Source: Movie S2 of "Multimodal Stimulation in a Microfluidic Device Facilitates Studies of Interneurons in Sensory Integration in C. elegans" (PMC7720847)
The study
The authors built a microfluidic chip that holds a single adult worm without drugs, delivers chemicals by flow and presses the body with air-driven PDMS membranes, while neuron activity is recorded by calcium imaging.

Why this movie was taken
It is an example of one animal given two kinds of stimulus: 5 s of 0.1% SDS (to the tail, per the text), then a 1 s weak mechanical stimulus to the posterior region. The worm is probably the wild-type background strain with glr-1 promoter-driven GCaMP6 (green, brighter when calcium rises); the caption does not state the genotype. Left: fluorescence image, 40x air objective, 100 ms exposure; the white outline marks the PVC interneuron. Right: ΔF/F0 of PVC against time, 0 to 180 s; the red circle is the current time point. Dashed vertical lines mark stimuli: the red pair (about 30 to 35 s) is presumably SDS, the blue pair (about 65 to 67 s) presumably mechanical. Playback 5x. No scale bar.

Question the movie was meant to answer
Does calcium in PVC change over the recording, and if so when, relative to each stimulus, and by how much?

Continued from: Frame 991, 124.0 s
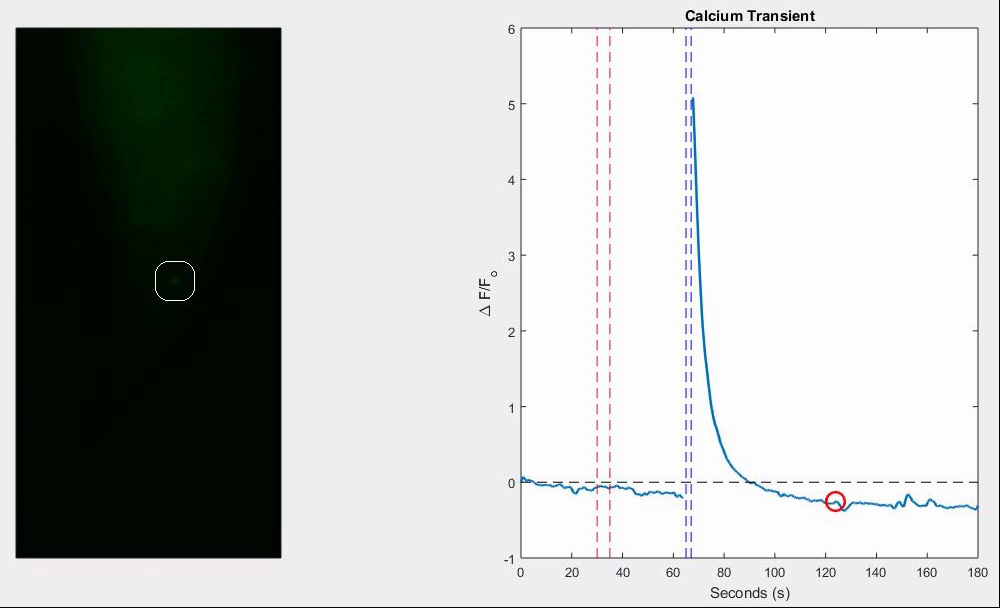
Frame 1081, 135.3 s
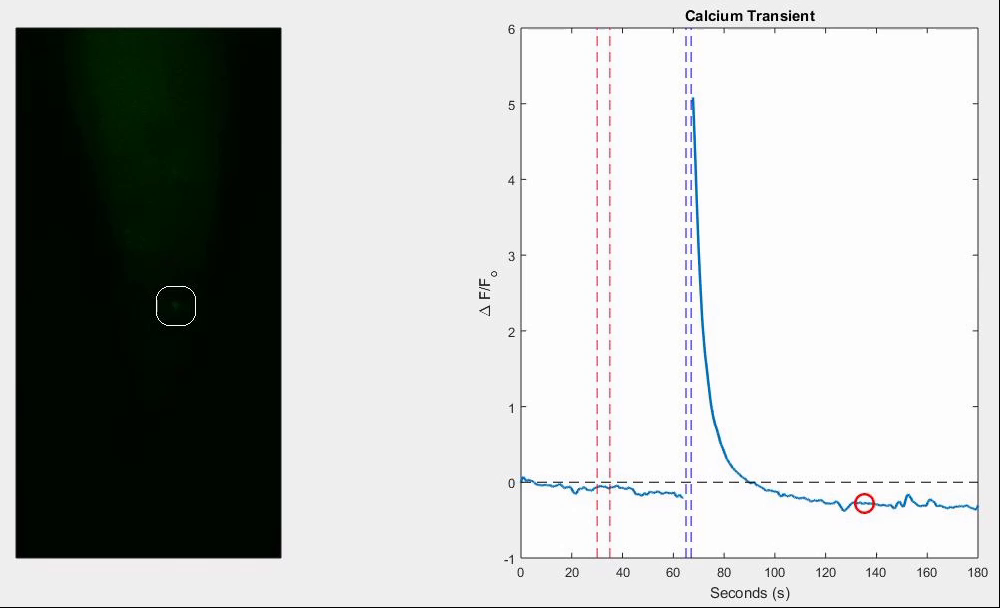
PVC stays at rest while the posterior body makes another pull and release, probably through body-wall muscle contraction. The tail draws PVC headward until 127.4 s, with the intestinal region swinging sideways, and holds it there until 128.9 s. It then relaxes within about 2 s, carrying PVC well past its starting point by 131.5 s and holding it there. This pull follows the one near 120 s by only about 7 s, too soon for both to be posterior contractions of a typical defecation rhythm. The intestine fades through it rather than brightening, so postural adjustment or slipping in the channel fits this one better.

ΔF/F0 dips from −0.25 to about −0.37 as PVC is held headward, where the soma is faintest and least sharp, then recovers to about −0.27 as the tail returns. That reversal points to focus rather than inhibition or bleaching.

The signal then holds almost flat, well above what a steady continuation of the pre-press drift would give. Bleaching that slows with time, or a stable focus, could explain the plateau.

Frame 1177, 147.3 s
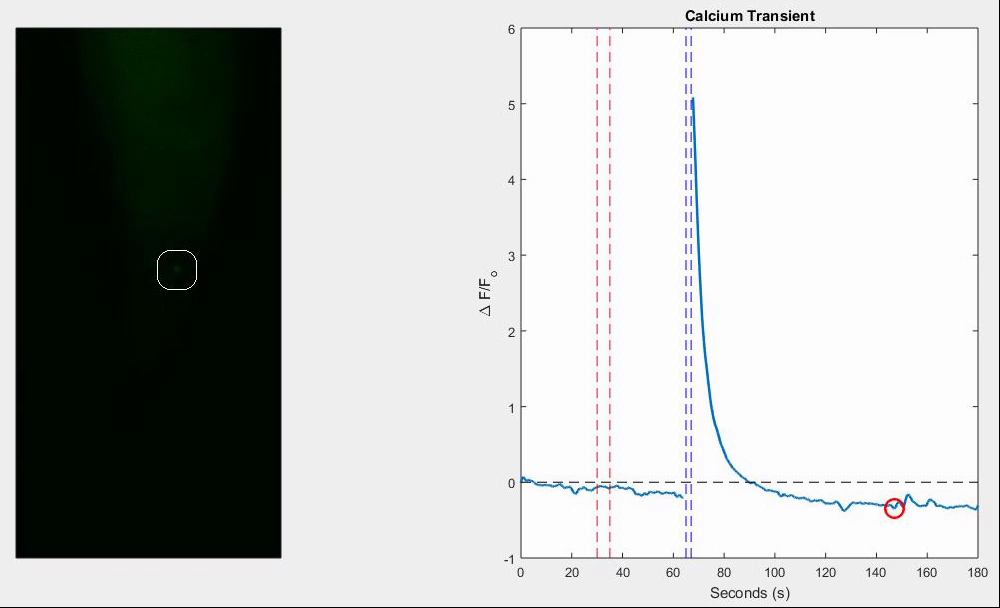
PVC stays at rest while the tail is drawn toward the head in two steps, again with no sign of renewed activation. In the first, from about 139 to 142.4 s, PVC moves headward by a third to two-fifths of its outline's width while the intestinal region swings strongly sideways; the tail then slips back slightly by 144.7 s. The second is larger and quicker, carrying PVC headward by well over half the width of its outline between 146.2 and 147.3 s, with the intestinal region moving sideways too. Uneven body-wall muscle contraction probably bends or shortens the posterior body, although forward slipping could add to the movement.

ΔF/F0 declines only from about −0.28 to −0.31 through the first step and the pause, extending the plateau and supporting bleaching that has slowed. It then dips to about −0.35 with the larger pull, and the soma loses sharpness, so focus loss is likelier than inhibition. The pull comes about 20 s after the one that ended near 129 s, and the intestine has not brightened with it so far, so it does not look like a beat of a defecation-like rhythm.

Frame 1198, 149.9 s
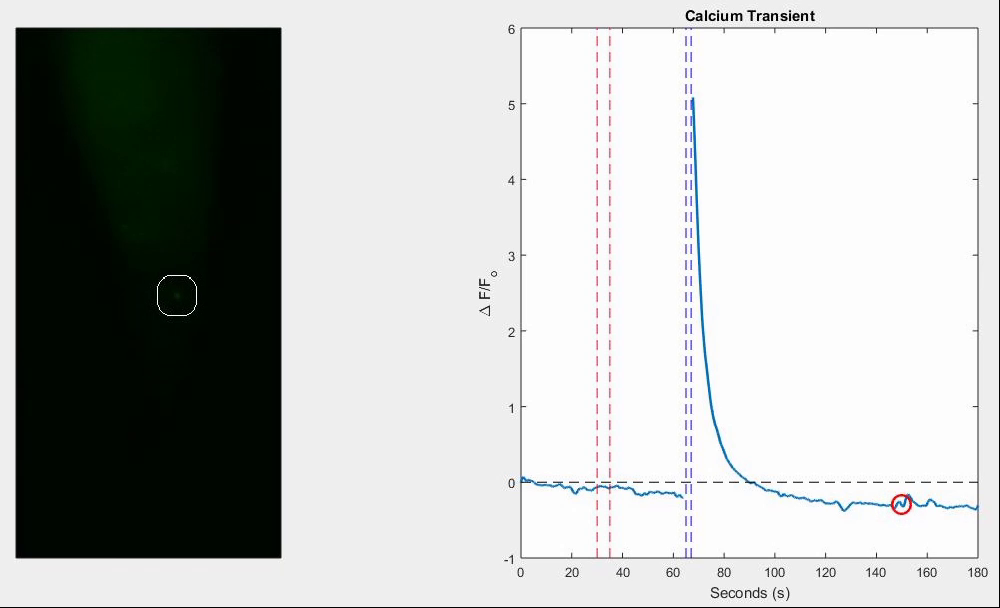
PVC stays at rest as the tail completes its latest pull and slides back, probably as posterior body-wall muscles relax. The tail draws PVC slightly farther headward until 147.8 s, then carries it away from the head by most of the width of its outline by 149.6 s, fastest around 149 s, and begins to creep headward again by 149.9 s. In the last second the intestinal region swings sideways while PVC hardly moves sideways, so bending or rolling of the posterior body accompanies the slide; slipping of the whole worm could add to it.

ΔF/F0 rises from about −0.34 to −0.25 during the slide, then eases to about −0.29 as the body swings. The recovery matches earlier releases, so refocusing is its likeliest cause. The small fall while PVC is still near its rearmost position suggests that tilt or depth matters as well as position along the body. A change of about 0.1 is too small to show that sliding re-excited PVC.

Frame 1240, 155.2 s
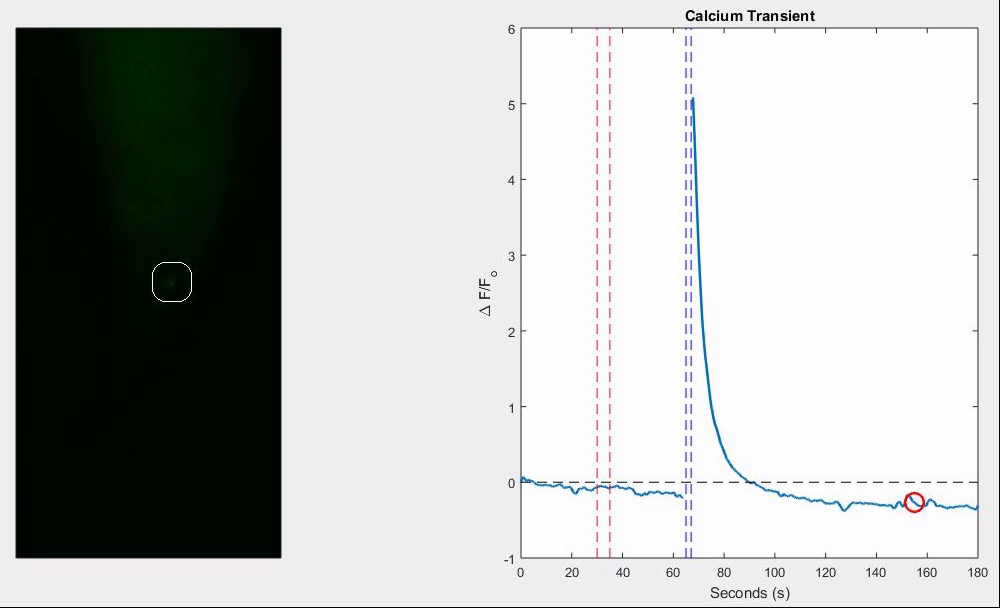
PVC stays near rest, with one small bump that is probably movement but could hide a weak calcium rise. The tail draws PVC headward by under half the width of its outline by 150.7 s, holds it almost still until 152.2 s, lets it slide back until 153.7 s, then pulls it headward again by 154.4 s. The intestinal region is bent far to one side during the hold and swings back as PVC slides, opposite to PVC's slight sideways drift, so the posterior body is probably bending or rolling through uneven body-wall muscle contraction.

ΔF/F0 climbs from about −0.32 at 150.7 s to −0.15 at 152.6 s, then eases to about −0.27. Most of the rise comes while PVC is nearly still along the body and the intestine is at its most bent, and the signal is already falling as PVC slides back. Position along the body therefore does not set the signal alone; tilt or depth could. The soma brightens only slightly. The bump exceeds most earlier movement changes, so brief input from touch receptors cannot be excluded, but it is only about 3% of the press response.

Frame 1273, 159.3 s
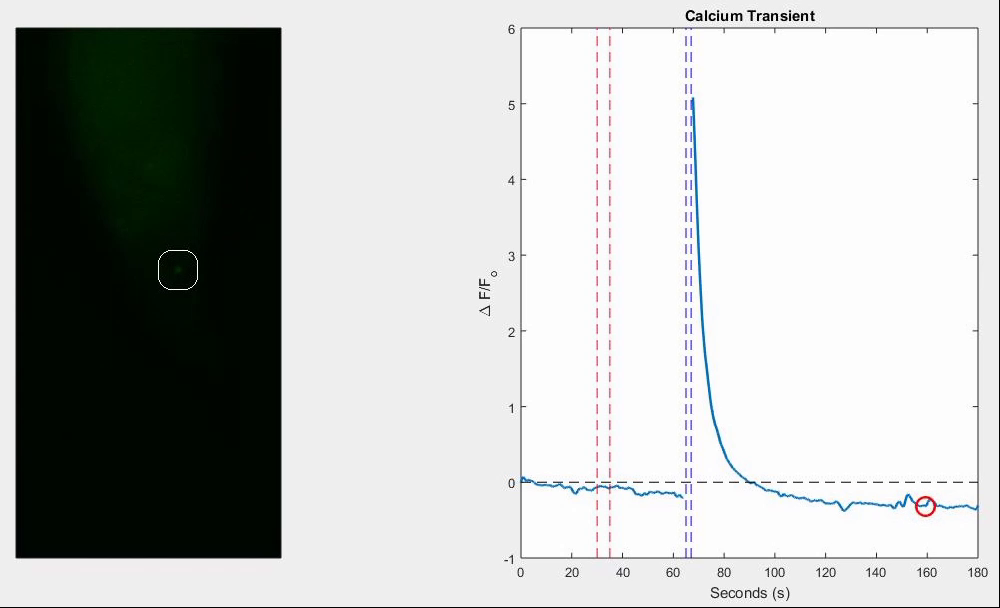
PVC settles back to rest, and the way its bump fades makes movement a better explanation for it than a calcium rise. ΔF/F0 goes from about −0.26 to −0.31 by roughly 157 s and stays near there, about where it was before the bump. Taking that as baseline, about two-thirds of the bump was gone within 3 s of its peak. After the press, PVC's signal took at least 3 s just to halve. A small calcium load can clear faster than a large one, so this weakens a calcium origin without excluding it.

The tail draws PVC headward by about a quarter of its outline's width by 156.6 s, holds it, slips back by 158.6 s and is drawn headward again by 159.3 s. In that last step the intestinal region swings strongly sideways while PVC shifts slightly the opposite way, so the posterior body is probably bending or rolling through uneven muscle contraction. The soma looks slightly crisper then, with no clear rise in the trace, so better focus is likelier than renewed activation.

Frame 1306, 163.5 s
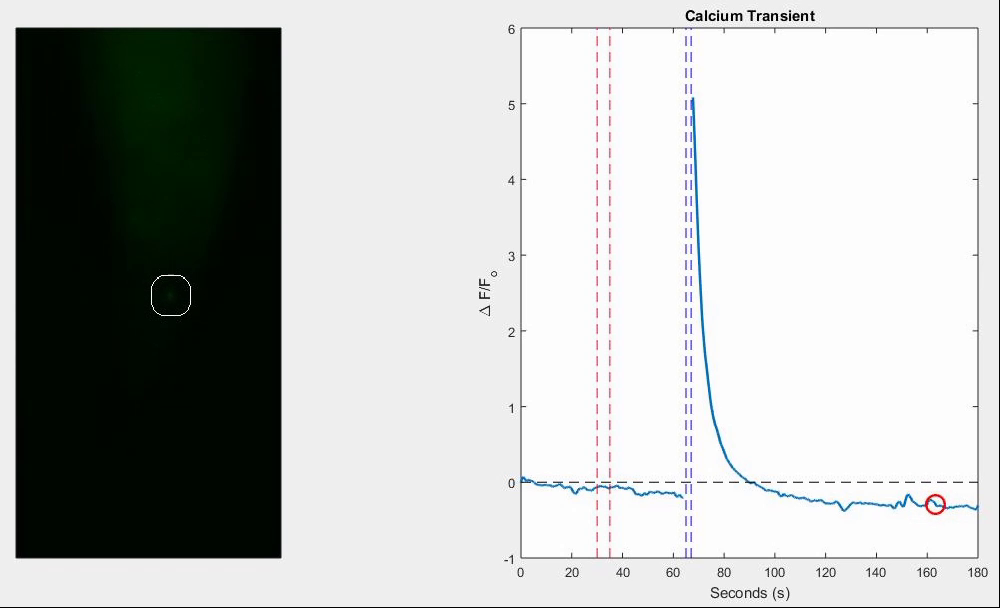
PVC remains at rest through another release of the tail, and its small signal rise again looks like refocusing rather than activation. The tail carries PVC away from the head by about the full width of its outline between 159.3 and 160.7 s, then holds it there until 162.8 s. The intestinal haze moves back too, so the posterior body-wall muscles are probably relaxing and letting the body lengthen, or the whole worm is slipping.

ΔF/F0 rises from about −0.31 to −0.23 with this slide, stays near that level during the hold, and returns to about −0.29 by 163.5 s as PVC is drawn headward by a third of its outline's width and the intestinal region swings sideways. This close match favours movement, although brief touch-receptor input cannot be excluded. The soma blurs at 160.1 s during the slide and reappears once the tail slows, so that fading is probably motion blur rather than a calcium drop.

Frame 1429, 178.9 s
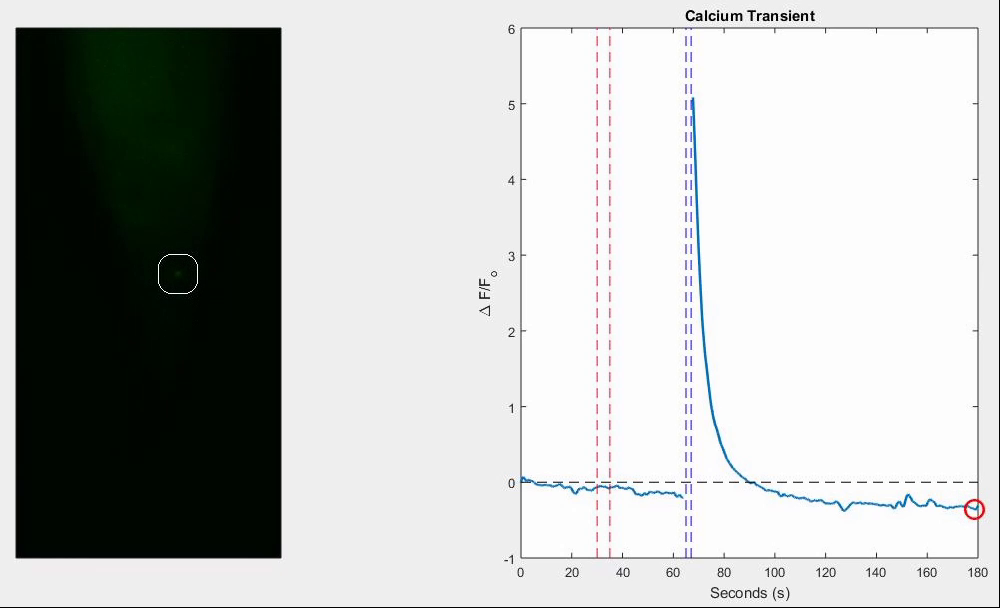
PVC ends this interval at rest, with no late or repeated activation more than 110 s after the press. ΔF/F0 stays near −0.31 to −0.35 through 176 s, then dips to about −0.37 by 178.9 s. The tail meanwhile draws PVC headward by half the width of its outline by 164.2 s, lets it slip back by 170 s, pulls it briefly headward again and releases it past its starting point by 175.5 s. A last pull then carries PVC headward by a full outline's width. During this final pull the intestinal region swings sideways, opposite to PVC's slight shift, so uneven body-wall muscle contraction is probably bending the body.

The soma looks no fainter during that dip, so focus loss alone may not explain it. The intestine beside PVC grows slightly brighter, which could lower the measured signal only if the analysis subtracts local background; that is not known.

Over the recording, PVC shows no detectable SDS response but a recorded maximum near 5 after the press, with recovery over tens of seconds. This shows strong mechanosensory drive, but this animal alone cannot show that PVC integrated the two stimuli.

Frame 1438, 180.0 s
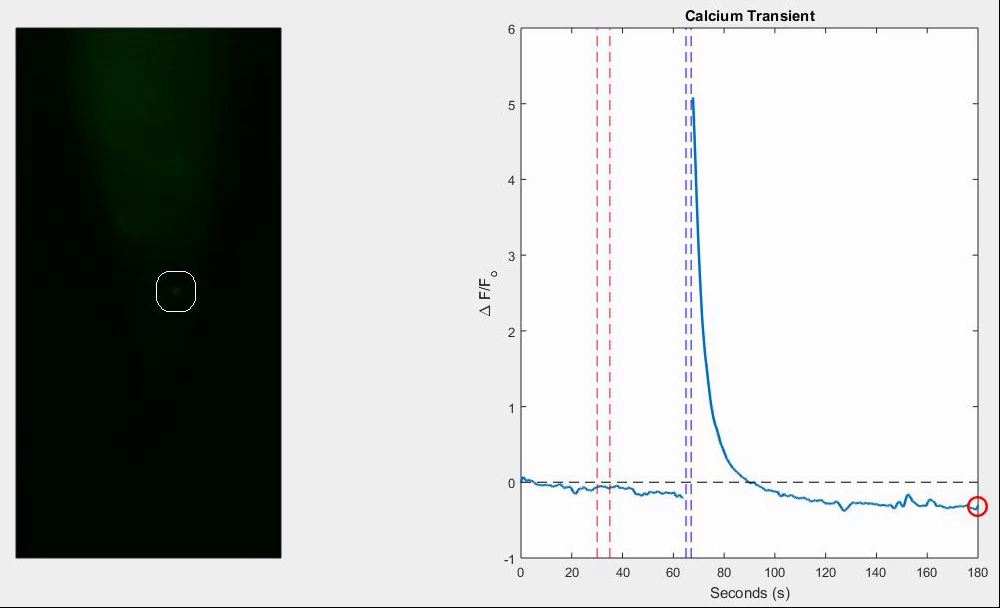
PVC ends the recording at rest, as the tail releases the headward pull described in the last note. Posterior body-wall muscles probably relax and let the body lengthen, though slipping of the whole worm could look the same. PVC slides away from the head by a little under half the width of its outline in about 1 s, and the intestinal haze shifts back with it.

ΔF/F0 rises only from about −0.37 to −0.32, within the range of earlier movement changes, so it does not indicate renewed calcium entry. The soma blurs during the slide even as the trace rises, and the intestine just ahead of PVC does not brighten, so neither sharper focus nor added haze explains this rise well; its cause is not visible here. Small changes in this trace therefore cannot be read as changes in PVC activity, whereas the press response stands far above them.

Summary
PVC is a tail command interneuron that, in other work, collects posterior touch and chemical input and promotes forward movement. Here it starts at rest, and its signal drifts slightly downward while the tail makes pulls and releases, probably through body-wall muscle contraction. SDS (about 30 to 35 s) evokes no detectable calcium rise, nor does one follow before the press. The press (about 65 to 67 s) first deforms the body and takes PVC out of focus; the soma is already glowing at 66.1 s, is bright and sharp by 66.5 s and is brightest at 67.3 to 67.6 s. PLM input, perhaps with harsh-touch or phasmid neurons, probably depolarises PVC and opens voltage-gated calcium channels, though neither step is imaged. Calcium then falls, quickly at first and more slowly later: ΔF/F0 is 2.9 at 70.3 s, 0.5 at 78.9 s and near pre-press level by about 101 s. PVC stays quiet to 180 s, with only small fluctuations, most of a size movement or focus could produce.

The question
Yes, PVC calcium changes, and the only clear change follows the press. ΔF/F0 goes from about −0.15 to −0.21 beforehand to a recorded maximum near 5.1 at about 68 s, then recovers over roughly 35 to 45 s, the end being blurred by the drifting baseline. During and after SDS it stays between about −0.04 and −0.21 (32 to 64 s), so any chemical response is below what movement could hide. The trace is blank from about 64 to 68 s, but the images fill the gap: PVC is at its resting brightness at 65.8 s, rises from 66.1 s and peaks only about 5% above where the trace resumes. In the paper's other recording the order was reversed: a press with no SDS before it left PVC without a visible rise, and 30 s of SDS then raised it to about 3.5, starting about 8 s after onset. That is compatible with SDS having primed PVC here, but the press strength there is not stated and animals vary, so two recordings cannot show sensory integration. It also suggests that 5 s of SDS may simply be too short.

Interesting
First, PVC's signal outlasts a brief touch by tens of seconds, with halving times lengthening from about 3 s to 6 s or more. This could mean slow calcium clearance, indicator buffering or lingering depolarisation. The slow decay is well supported, its cause is not. Voltage imaging, or a faster indicator in PVC, would separate them.

Second, the intestine brightens by a quarter to a third for several seconds after strong headward pulls near 20, 62 and 120 s, while PVC does not. A defecation-like rhythm, with reporter leaking into the gut and its timing perhaps reset by the press, could do this; so could rolling of the body. Confidence is low: the gaps are 41 and 58 s, and other pulls fall between. A gut-specific calcium reporter, with expulsions scored, would test it. None of the tail pulls clearly excites PVC, perhaps because they are too gentle.

Third, after the press the tail moves away from the head despite strong PVC activation, with no visible forward escape. It returns PVC to where it lay before the pull at 62 s, so relaxation of that pull may explain it as well as elastic recoil or confinement; confidence is low because the head is out of view. Whole-body imaging with muscle calcium, and presses in touch-insensitive mec-4 mutants, could distinguish recoil from a neural response.

